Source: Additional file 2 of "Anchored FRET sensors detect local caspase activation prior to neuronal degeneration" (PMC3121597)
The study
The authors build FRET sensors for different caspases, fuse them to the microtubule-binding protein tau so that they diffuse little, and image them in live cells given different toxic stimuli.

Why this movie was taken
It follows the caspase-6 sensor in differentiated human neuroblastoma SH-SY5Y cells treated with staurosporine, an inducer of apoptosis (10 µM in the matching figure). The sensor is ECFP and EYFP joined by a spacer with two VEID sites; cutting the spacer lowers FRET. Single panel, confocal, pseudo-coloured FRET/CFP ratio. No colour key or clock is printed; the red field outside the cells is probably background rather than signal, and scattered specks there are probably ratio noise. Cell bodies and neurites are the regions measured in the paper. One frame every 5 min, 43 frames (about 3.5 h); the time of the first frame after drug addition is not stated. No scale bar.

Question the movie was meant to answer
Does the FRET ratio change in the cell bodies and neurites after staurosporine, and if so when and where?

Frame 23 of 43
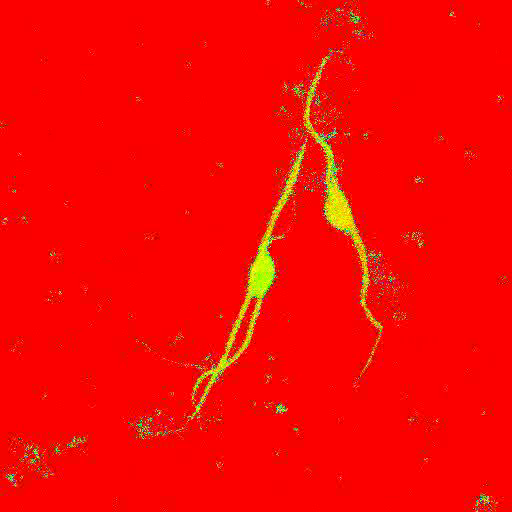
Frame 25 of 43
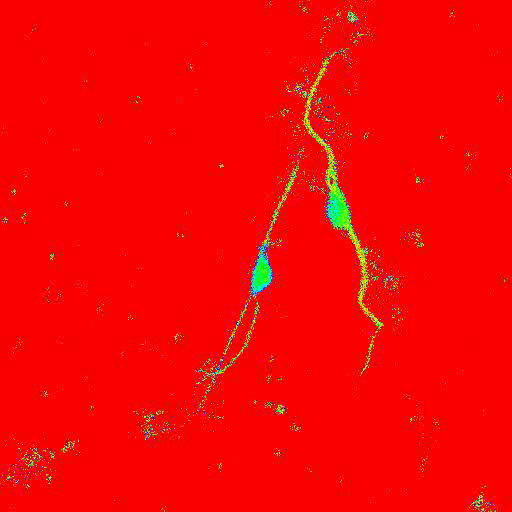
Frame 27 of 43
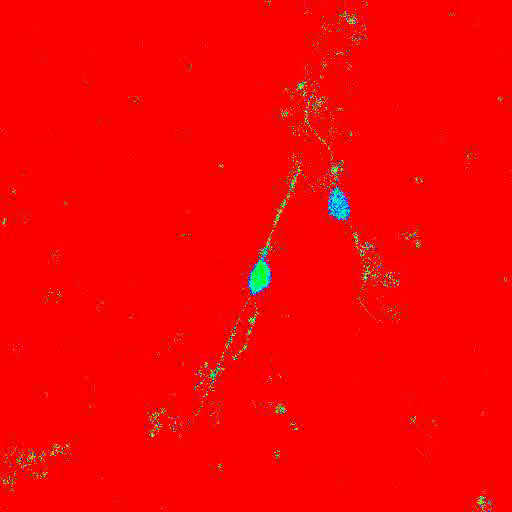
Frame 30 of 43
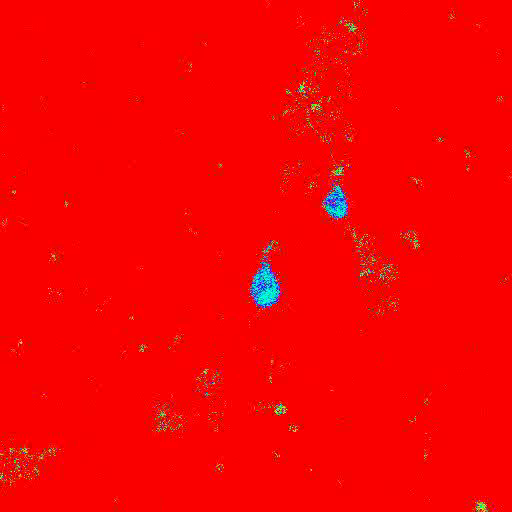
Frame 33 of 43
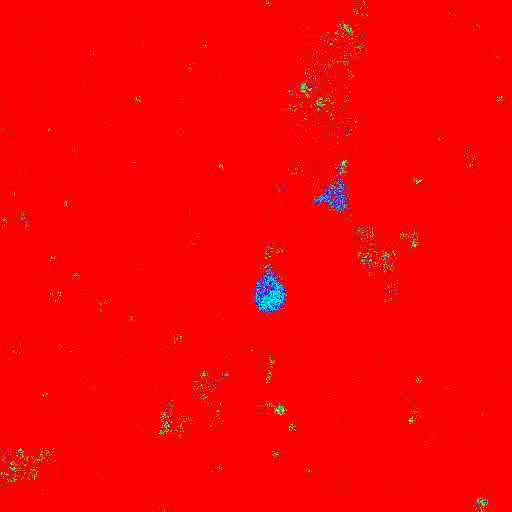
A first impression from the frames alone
The neurite 'collapse' may partly be released ECFP draining out, not structural loss. Right-hand neurites go from thick and continuous (frame 25) to threads on the same paths (frame 26), near and far parts together, with no visible retraction front. The left-hand neurites had thinned in the same way a frame or so earlier. Remaining threads look less ratio-shifted than the somata. If cutting frees ECFP while EYFP stays on tau, ECFP loss could blank ratio pixels while the neurite and EYFP-tau persist, and ECFP collecting in the soma would lower the ratio there. The disappearance could then itself report neurite cleavage, and the soma-first order could be partly redistribution. This is inference; the display threshold is unknown.

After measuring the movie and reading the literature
Fading neurites may partly report sensor cutting
In two of two dying cells the nerve-like branches faded over nearly their whole length within one frame of this ratio movie while their paths stayed visible, so the fading may partly be a loss of sensor signal rather than collapse, but without the raw colour channels shrinkage cannot be ruled out.

The tests that would settle this - raw CFP and YFP, total ECFP, a membrane or tubulin marker - cannot be run on a ratio movie. What follows separates what is seen from what is inferred.

Seen: in two of two cells and five of five measured neurites, displayed signal drops by roughly half to three quarters in one frame, at frame 24 in the left cell and 26 in the right. In four neurites near and far parts fade together. In the fifth, the right lower one, the thin tip goes first; its thinness and its distance from the soma cannot be told apart. In the left cell the threads then hold for four frames and vanish at frame 28, when the soma begins to enlarge on screen. The right cell shows no clear plateau. The somata shrink on screen too, with low-ratio rims.

Inferred: the fading may largely be sensor signal lost on cleavage, on neurites still present (about 50%). The paper's single-channel images support the ingredients: after cutting, EYFP stays on processes where ECFP is faint, and these look less ratio-shifted than the cell body (one cell each in Fig 2D and 6C). Against this, the matched staurosporine control shows an uncuttable-sensor neurite vanishing within 10 minutes as well, so structural loss alone could do it (about 35%). Both probably contribute.

The first reader's specific cause, ECFP drainage blanking the pixels, fits poorly. Losing CFP alone should raise the ratio, but the threads shift towards low ratio against uncut neurites of matched signal, in five of five neurites though weakly in one. The authors' graph shows left neurites falling to about 40-60%. The key is red at both ends, so blank may equally mean a vanished FRET numerator.

Could redistribution explain soma-first? In part, plausibly. A uniform-cleavage model matches the published means, but with as many parameters as data. Against a full explanation, the same sensor under amyloid-beta gives nearly coincident soma and neurite curves, and no lag is stated for the caspase-3 and -9 sensors.

The source uses ECFP/EYFP separation as proof of specific cleavage and, in the parts read, not as a bias. The same laboratory's 2016 paper says early central decline with this sensor likely reflects liberated, diffusing ECFP. The core idea is therefore in print; what remains is its application to this movie, untested. Limits: one movie, two cells, unknown mask rule, and a frame interval that may be nearer 10 than 5 minutes.

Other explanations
1. Structural shrinkage or retraction as the main cause of the first fading (about 35%). For: uncuttable-sensor neurite also vanishes under staurosporine; somata shrink; right lower tip lost first. Against: near and far parts drop together in 4 of 5 neurites, threads persist on the same path; with Abeta the uncuttable neurite breaks into yellow beads instead (1 cell).
2. ECFP drainage as the dominant cause of blanking, as proposed (about 15%; overlaps the best explanation). For: Fig 2D/6C. Against: losing CFP with EYFP kept should raise the ratio, but 5 of 5 neurites shift low (weak in one) and the authors plot left neurites at about 40-60%.
3. EYFP-tau or microtubule loss, whole sensor washed out (about 10%; overlaps 1). Not excluded.
4. Soma-first order: partly redistribution about 45%, entirely about 10%. Against entirely: Abeta VEID and DEVD soma and neurite curves nearly coincide (1 graph each); no lag stated for caspase-3 and -9 sensors; targeted neurite responds with the soma after KillerRed.
5. Focus, drift, bleaching, splicing (under 5%): the two cells change at different frames while background specks stay.

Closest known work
Nearest: PMC4883394 (opened), same laboratory, 2016, same tau-anchored VEID sensor, staurosporine, SK-N-AS cells. Its Fig 2 legend says the early FRET decline in central parts 'is likely reflecting liberation of ECFP from the anchorage and its resulting ability to diffuse'. Same: freed ECFP as the reason for an early central drop; anchored sensor enriched in processes, soluble sensor hardly seen there. Differs, and all that is left as new: applying this to the 2011 soma-first result and to neurite fading in the ratio image, which I did not find in the parts read; here it rests on one movie and is untested.
PMC3121597 (source, opened): ECFP/EYFP separation shown, bias not discussed.
PMC2517613 (abstract only): diffusion-corrected FRET imaging of Src; same general worry, not a cleaved sensor.

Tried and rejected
- Two-step loss as a general rule: narrowed to the left cell after the right cell showed no clear plateau.
- 'No front anywhere': narrowed to 4 of 5 neurites.
- Uncuttable sensor as a clean contrast: rejected; the beaded neurite is the Abeta case, while under staurosporine an uncuttable neurite vanishes too.
- Reading thread colour directly: thin uncut tips have similar mixed colours; replaced by matched-signal controls.
- Wide-band colour sums: contaminated by specks.
- Red as only 'CFP lost': key is red at both ends.
- Mixing model as a test: under-constrained.
- ECFP mass balance: impossible from a ratio image.
- Searches for other reports of donor-release bias found only PMC4883394 as directly relevant.

